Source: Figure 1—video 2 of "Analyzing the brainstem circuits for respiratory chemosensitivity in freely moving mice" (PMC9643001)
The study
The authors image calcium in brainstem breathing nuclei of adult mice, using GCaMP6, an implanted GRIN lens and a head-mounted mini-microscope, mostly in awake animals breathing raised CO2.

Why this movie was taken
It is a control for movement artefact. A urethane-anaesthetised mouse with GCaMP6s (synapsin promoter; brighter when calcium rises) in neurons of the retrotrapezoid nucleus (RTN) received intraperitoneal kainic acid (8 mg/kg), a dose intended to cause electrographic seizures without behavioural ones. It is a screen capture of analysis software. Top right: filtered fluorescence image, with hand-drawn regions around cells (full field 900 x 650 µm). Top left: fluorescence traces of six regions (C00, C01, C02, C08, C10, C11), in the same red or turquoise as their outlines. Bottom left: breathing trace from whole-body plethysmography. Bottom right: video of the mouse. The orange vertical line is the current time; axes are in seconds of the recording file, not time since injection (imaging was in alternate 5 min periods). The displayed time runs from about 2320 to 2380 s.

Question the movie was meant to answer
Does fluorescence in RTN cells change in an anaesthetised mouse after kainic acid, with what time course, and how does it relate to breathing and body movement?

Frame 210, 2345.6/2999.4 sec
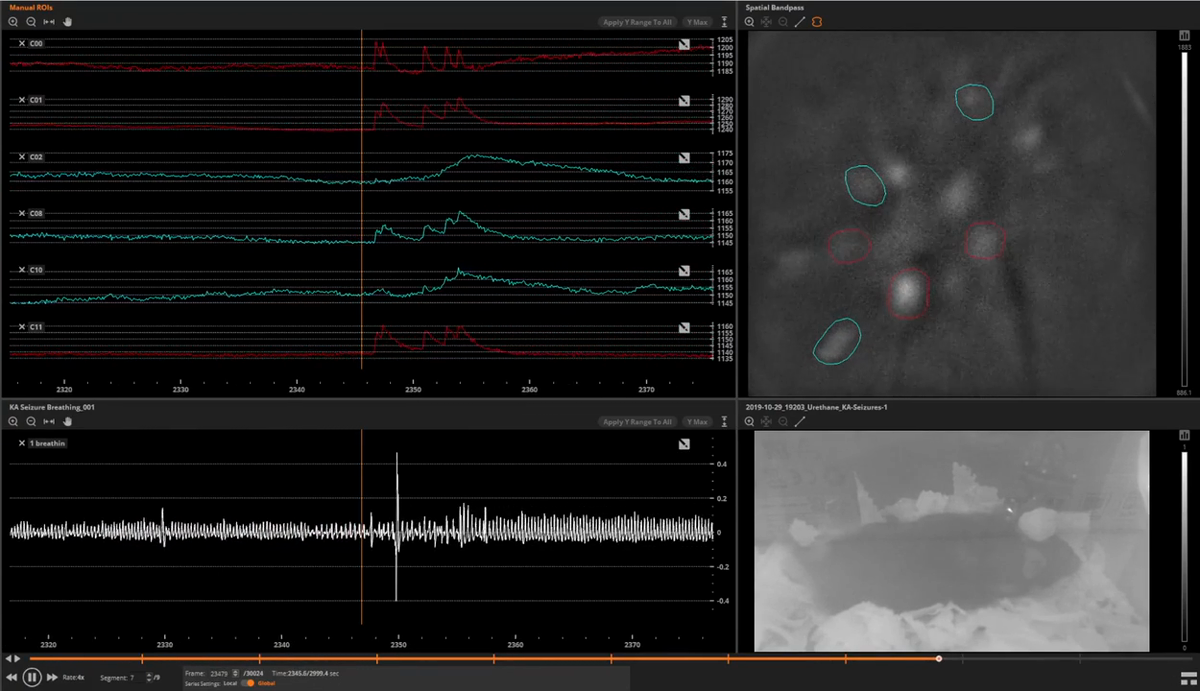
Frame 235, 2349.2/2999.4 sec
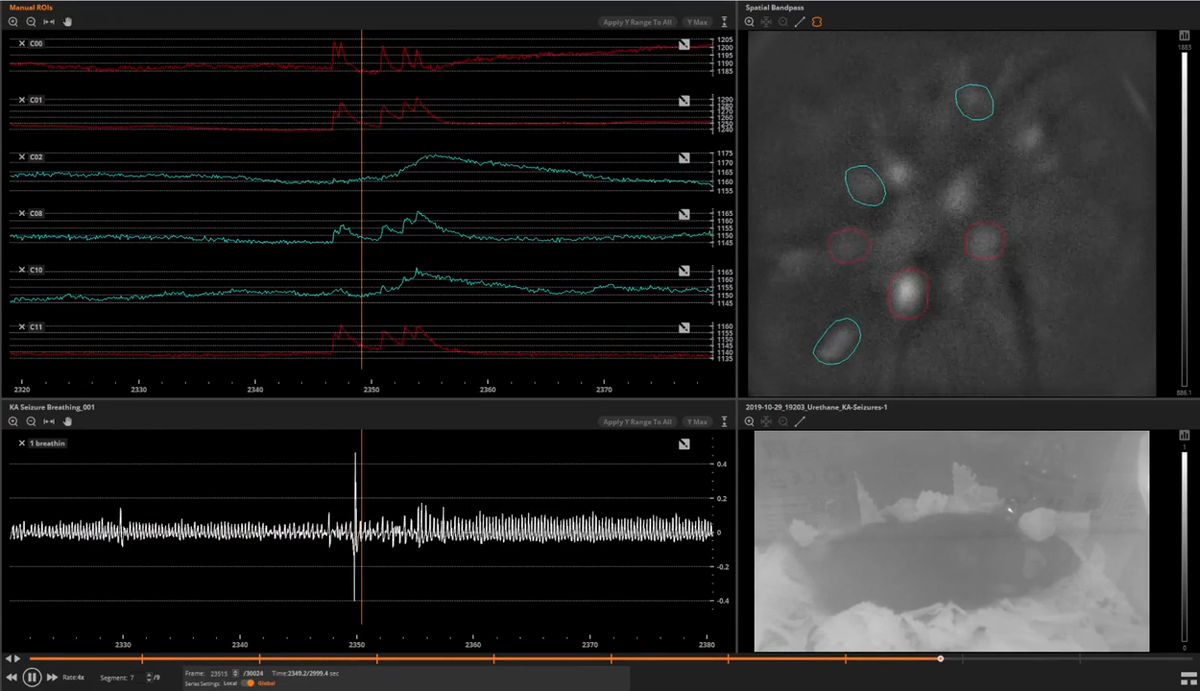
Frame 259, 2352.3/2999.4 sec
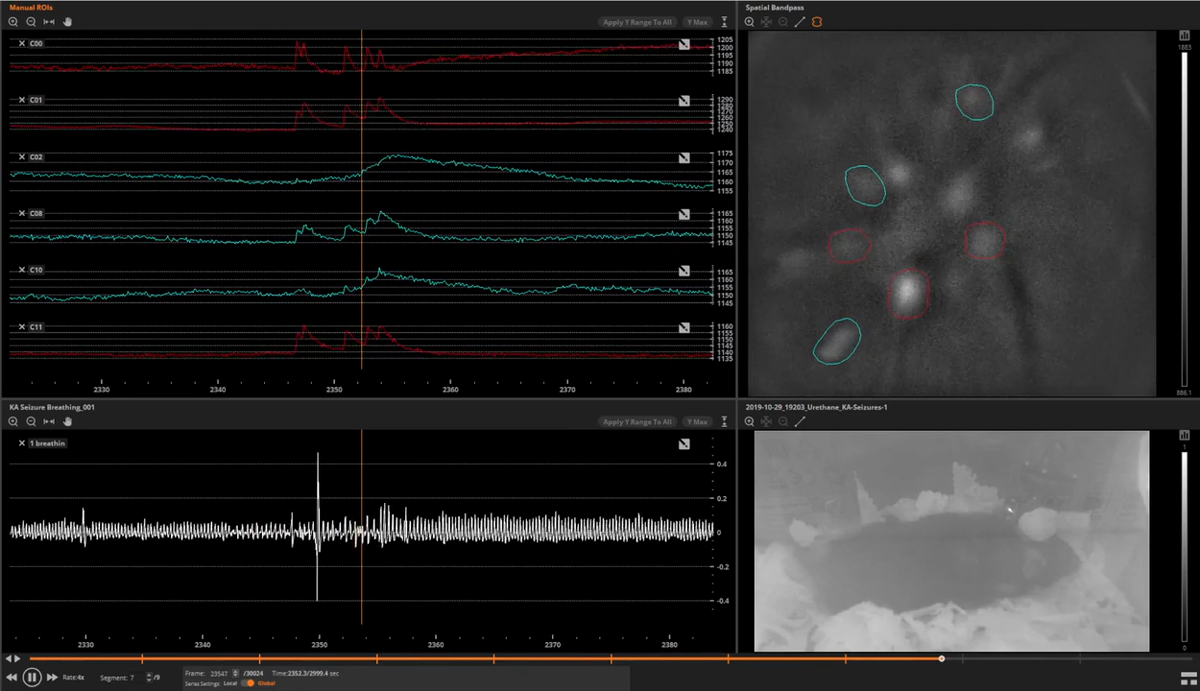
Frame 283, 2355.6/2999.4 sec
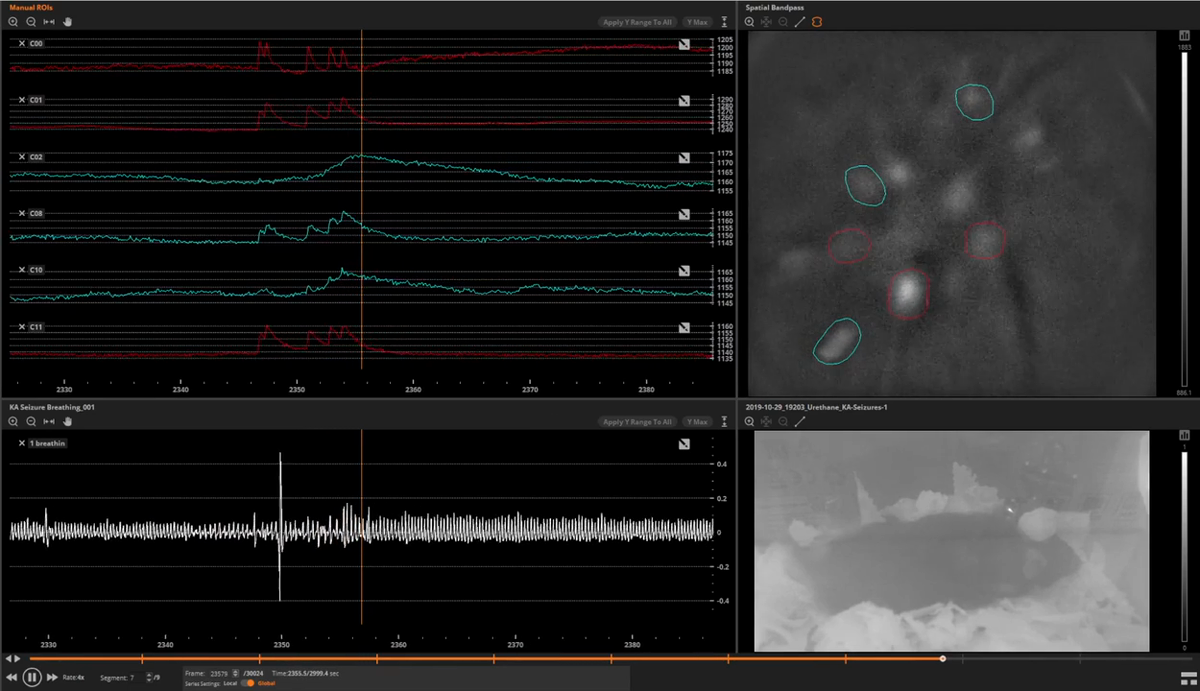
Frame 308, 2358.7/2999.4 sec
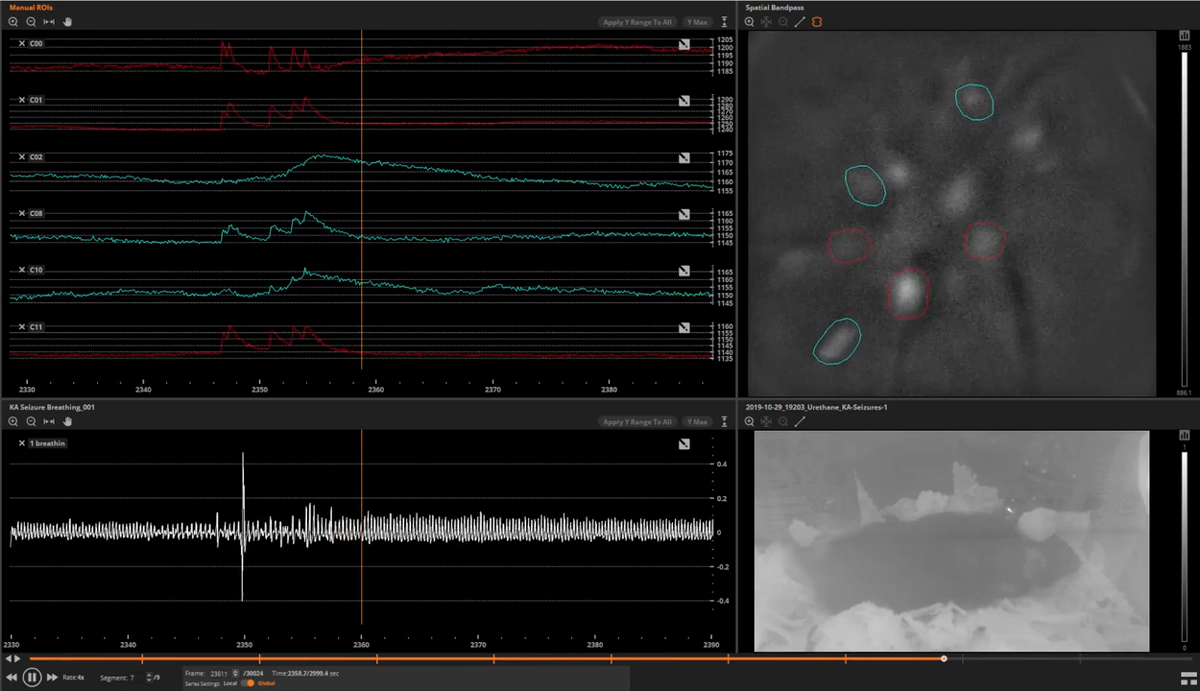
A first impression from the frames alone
RTN neurons fire a self-terminating, accelerating run of four synchronous bursts. Seen: shared steep calcium rises just before 2347, 2351 and 2353 s and near 2354 s, with gaps shrinking from about four to two to one second, then an abrupt stop. Most kainate seizure discharges are described as slowing their clonic rhythm before they end, so acceleration into termination is not the simplest expectation. Inference: this may be a brief local brainstem discharge, recruitment by a subcortical generator, or only the calcium envelope of faster firing. It is one episode, without EEG.

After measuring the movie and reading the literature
Five shared calcium jumps, already plotted in paper
In one anaesthetised mouse given kainic acid, four of six outlined breathing-area cells brightened together five times in about seven seconds, without a steady speed-up; the paper already plots this episode, and the picture also shifted sideways at two of the five jumps.

The retrotrapezoid nucleus (RTN) helps set breathing. Here it was imaged in one urethane-anaesthetised mouse more than an hour after kainic acid. The first reader saw four synchronous bursts, accelerating and then stopping. The tests that claim needs could not be run: there is no EEG, vehicle injection or full set of bouts. The one test available, the interval sequence, went against it.

Shared events are real in four of six outlined cells. C01, C08 and C11 rise five times out of five, at about 2346.7, 2347.35, 2350.9, 2352.85 and 2353.85 s; C00 has four measured onsets and a fifth peak by eye. C10 and C02 mostly climb slowly. The raw image brightens in cell-shaped patches, including the unoutlined cell beside C08, while two other bright cells do not clearly follow; one diffuse region does, so some shared light is likely.

The first 'burst' is a doublet, so gaps run 0.6, 3.6, 1.9, 1.0 s. Merged, they shrink (4.1, 1.9, 1.0 s), an order that chance gives one time in six. That late bursts close up because drive is rising is inference.

The image shifts sideways at two of five rises, by 2.5 and 5 pixels against 0.13 pixel SD before. This does not explain the main signals: shift alone takes C01 from 121 to 125, whereas it reached 150, or 146 when tracked. A later 2 pixel shift had no calcium step. C00 is less secure and axial motion was not measured. The panel is labelled as bandpass, unlike the motion-corrected panels of three other movies, so the plotted traces may still have been corrected.

Breathing timing is unsafe: panel cursors differ by about 1.3 s on their own axes, and Fig. 1G places the large breathing deflection earlier after onset than either reading of the movie.

The paper plots this episode in Fig. 1G, doublet included, and attributes it to presumed seizure invasion. Fig. 1F shows a flat baseline, isolated events and a second bout that may also close up, at poor resolution. Awake RTN cells can share transients without kainate. A later paper with EEG records kainate seizures altering RTN calcium. In a human taxonomy, 31 of 51 DC-recorded patients lacked terminal slowing and one seizure accelerated.

Conclusion: real shared calcium activity, probably kainate-provoked and already plotted. Accelerating termination rests on a miscount and one short sequence. What remains is a caution about displacement and timing, not a new biological result.

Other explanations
1) Movement artefact. For: shifts at 2 of 5 rises; C00 is small, decays fast and dips below baseline. Against: shift-only prediction too small in C01, C11, C08, un1; un2/un3 do not clearly follow; 3 of 5 rises lack a clear shift; a 2 px shift near 2355.9 s has no rise. Sole cause about 5%; contribution to C00 about 40%. Axial motion untested.
2) Movement or breathing drives the neurons. For: jerks and changed breathing accompany the run. Against: breathing deflections near 2299, 2314 and 2330 s on the breathing axis, 3 of 3, have no calcium step. About 10%.
3) RTN population events unrelated to kainate. For: awake movie. Against: flat plotted baseline and urethane suppression, but no vehicle control. About 10%.
4) Shared out-of-focus light or neuropil. For: one-photon imaging; bg3 follows. Against: cell-shaped difference maps. Contributor to apparent synchrony about 25%.
5) A distinct accelerating, terminating generator. For: merged gaps 4.1, 1.9, 1.0 s; second bout roughly 4 then 1.7 s by eye. Against: 0.6 s opening doublet; 2 bouts in 1 mouse; isolated single events. About 10%.

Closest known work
Nearest: PMC9643001 (source; opened): same episode plotted and attributed to presumed seizure invasion. Left as new: only the interval description and the displacement at 2 of 5 rises, neither a biological discovery.
PMC10773801 (opened; figures not seen): intrahippocampal kainate, freely behaving mice, EEG; large RTN and RVLM calcium signals during seizures of about 34 s. Same: kainate seizures alter RTN calcium. Differs: awake, EEG; no burst intervals in passages read.
PMC7375810 (opened): human intracranial seizures; logarithmic/square-root slowing in 20 of 51 DC-recorded patients, 31 of 51 without; one seizure accelerated at its end and was modelled. Acceleration therefore has a precedent, in human focal epilepsy.
PMC7089769 (opened): model and human recordings with lengthening inter-burst intervals before termination; a global excitatory input ends model status without slowing.
PMC9490431 (abstract opening only): Scn8a seizure apnoea; no RTN imaging mentioned there.

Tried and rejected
Lateral motion as sole cause: registration with imposed-shift control, tracking and shift-only prediction; insufficient for C01, C11, C08. Phase correlation was unreliable in the sub-field (imposed 0.5 to 1 px under-read), so a brute-force search was used. Body twitch: largest frame difference (frame 251) is probably a compression keyframe (frames 128, 251, 378 recur at about 125 frames); whole-panel shift at most 0.2 px, but a local body-outline change at 2352.5-2354.5 s remains unexplained. Burst-locked breathing: not judged because alignments disagree. Second-bout intervals: too low in resolution for a firm measure. Awake bursts: viewed, not quantified.

